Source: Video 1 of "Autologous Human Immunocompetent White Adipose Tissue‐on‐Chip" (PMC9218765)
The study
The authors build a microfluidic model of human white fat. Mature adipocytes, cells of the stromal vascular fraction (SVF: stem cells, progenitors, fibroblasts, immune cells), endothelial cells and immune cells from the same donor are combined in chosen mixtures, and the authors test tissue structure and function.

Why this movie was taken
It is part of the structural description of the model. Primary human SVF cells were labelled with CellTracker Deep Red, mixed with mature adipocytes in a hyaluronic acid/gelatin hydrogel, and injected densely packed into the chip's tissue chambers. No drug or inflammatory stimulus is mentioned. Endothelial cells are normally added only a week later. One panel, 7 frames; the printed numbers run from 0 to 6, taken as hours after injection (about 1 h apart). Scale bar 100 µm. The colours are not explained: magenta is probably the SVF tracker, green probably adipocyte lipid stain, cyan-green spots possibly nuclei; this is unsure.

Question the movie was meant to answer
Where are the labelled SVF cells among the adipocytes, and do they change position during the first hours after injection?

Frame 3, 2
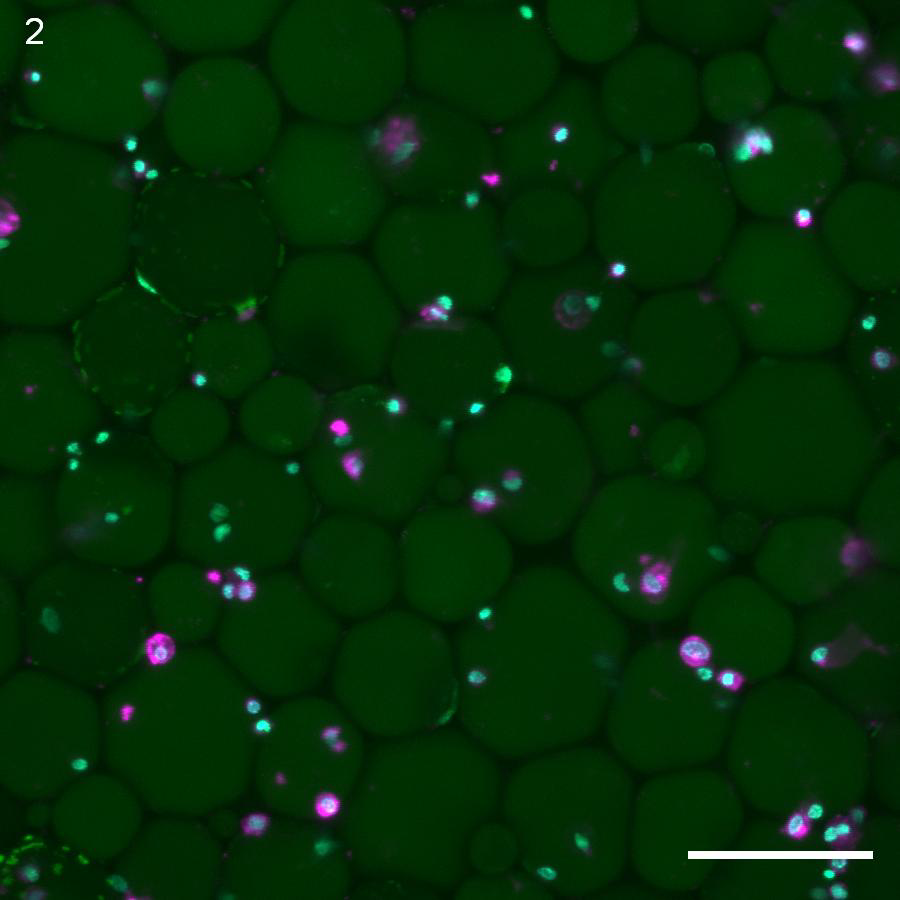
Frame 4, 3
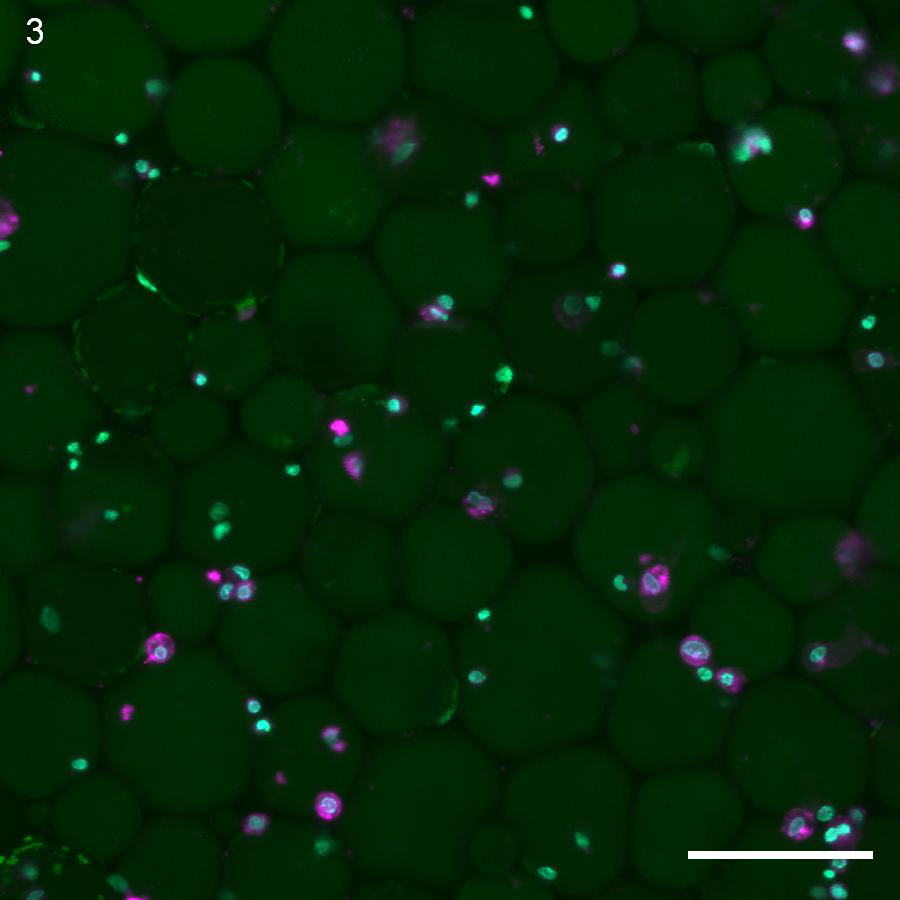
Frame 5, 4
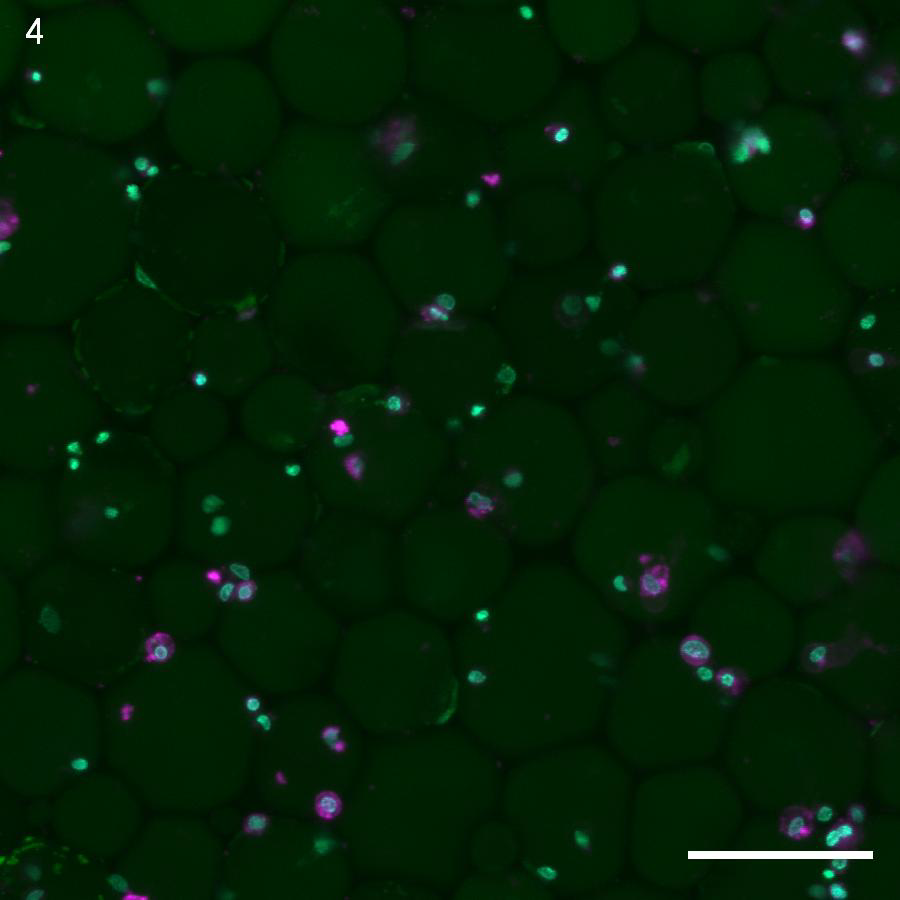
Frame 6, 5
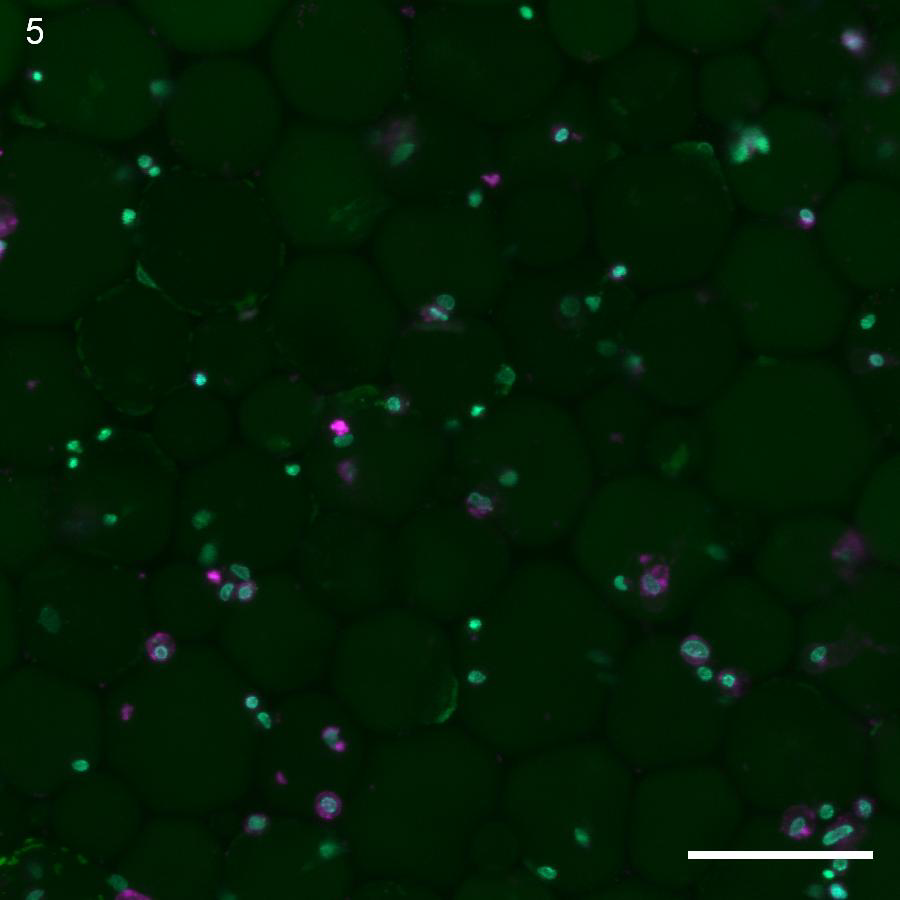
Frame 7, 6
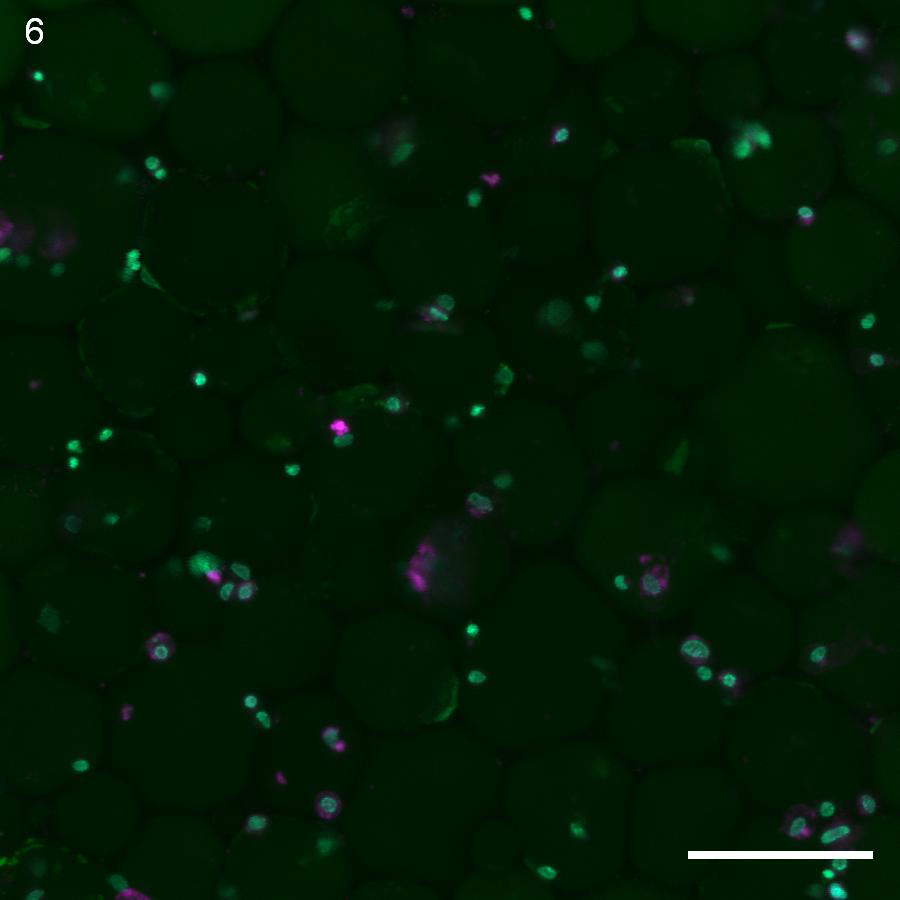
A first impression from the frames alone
A weakly tracked cell reverses, then crawls along an adipocyte seam and ends at the flattened rim nucleus. Seen: one small cell shifts away from two nearly stationary neighbours by hour 3. A similar cell lies on their other side at hour 4, and it advances in the same direction at hours 5 and 6, up to the flattened nucleus, where its signal shows two or three lobes. Inference: seams between lipid-filled adipocytes may act as tracks, and the cell may be a patrolling leukocyte inspecting this adipocyte, which is unusual in having a speckled rim and a dim fill. A progenitor crawling along the seam is equally possible. The final lobed signal could be contact with another cell, a multilobed nucleus or motion during the scan.

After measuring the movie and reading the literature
A small cell may creep between fat cells
In one movie of a human fat-on-a-chip, one small bright spot appears at successive places along the gap between two fat cells, about 70 micrometres in three hours, but hourly pictures and unsteady brightness leave open whether it is a single crawling cell and do not show that it sought anything.

The tests that would settle this cannot be run: dense time-lapse to prove one cell, markers for its type, beads for flow. The one identity test that could be run came out against a simple story. Compared with 22 stationary spots, this spot loses light at hour 2 and gains it at hour 6 more than any of them, and gains extra light at two intervening steps too. A single cell of constant brightness does not do that unless it changes depth or meets another.

What is seen is real. A small, weakly tracked, nucleus-sized spot lies above two neighbours up to hour 3, below them at hour 4, further down at hour 5, and beside a crescent nucleus at hour 6. Its last three steps are 30, 14 and 24 µm, against a field median near 0.6 µm among 62-69 objects. Its distance to the crescent falls from 79 to 8 µm. The field does not shift and nearby cells drift slightly the other way. An unrelated bright spot so near has about 2% chance per hour, estimated after the event was chosen. I put one migrating cell at 55%, different cells crossing the focal plane at 30% and passive transport at 15%; chips are fed by gravity overnight after injection.

The reversal is one 6 µm step. The early object is two-lobed and the final one has up to three lobes, so other cells may be involved at both ends.

The interpretation is untested. The spot keeps to the ordinary adipocyte's side of the seam (inferred), the crescent lies where the seam ends, and the movie stops there. Of two small movers followed, one ends near a speckled-rim adipocyte; the other ends over 200 µm from those noted, and was not shown to follow a seam. Nothing identifies either as a leukocyte or progenitor. All three other movies are z-stacks and cannot help.

The source paper already states that some stromal cells migrate in this movie while most stay, and Figure 6b shows a still. The supplement adds nothing on this movie; it reports crown-like structures only at day 5. Migratory tracks in adipose-like gels are known for ovarian cancer cells, and macrophages attacking adipocytes have been filmed. What is left is one visible, uncertain example of migration the authors reported. Z-stacks every minute or two with CD45 and PDGFRA labels and beads would decide it.

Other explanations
1. Different cells entering and leaving focus, about 30%. For: hourly frames; brightness changes outside all 22 controls at f2-3 and f6-7; 12 new objects at f7; lowest frame correlation at f6-7, 0.86 against 0.93-0.96. Against: one spot only in each of f4-f6, one direction, about 2% chance each.
2. Passive transport by flow or settling, about 15%. For: chips are supplied by gravity overnight after injection; no beads or flow control; movement in one direction. Against: two neighbours a few µm away stay put, tissue drifts the other way, steps are uneven. Cannot be tested here.
3. Attraction to, or inspection of, the abnormal adipocyte (a sub-case, about 5%). For: ends 8 µm from its crescent nucleus. Against: on the ordinary adipocyte's side; the seam ends there; the movie stops on arrival; the other followed mover ends more than 200 µm from the three rimmed adipocytes noted. 1 of 2 movers ends at one.
4. Final lobes: two nuclei or cells together (favoured by extra light), a multilobed nucleus, or motion during the scan. The jaggedness test did not discriminate, so motion is not excluded.
5. Stage drift or bleaching as the cause of displacement: rejected.

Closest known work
PMC9218765 (source, opened): nearest; same movie, migration of some SVF cells among adipocytes already stated. Left over: one described path along a seam, n = 1.
PMC12480658 (opened, keyword passages): microstructure and mechanical anisotropy of adipose-like gels and fat form migratory tracks; same guidance idea, but ovarian cancer cells.
PMC4669775 (opened, keyword passages): time-lapse of macrophages attacking single human adipocytes; identified macrophages layered onto adipocyte culture, not packed tissue.
PMC3372513 (opened, keyword passages): optical imaging of adipocytes and macrophages in fat; no seam migration in the passages read.
PMC12307229 (abstract only, not opened): leukocytes follow the path of least resistance among pores; not fat.

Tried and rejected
Drift as cause: global shifts <=0.4 px, rejected. Local registration windows gave inconsistent shifts, probably because the mover biases them; replaced by local medians of linked objects. Brightness continuity as proof of one cell: came out against (22 controls). Edge-jaggedness as sign of motion in the scan: mover not above field, no discrimination. Long-reach linking gave likely false 40 µm links elsewhere, so the raw count of movers is not used. Seam minima fail in late frames. Whether tracks end at abnormal adipocytes: 1 of 2, no power.

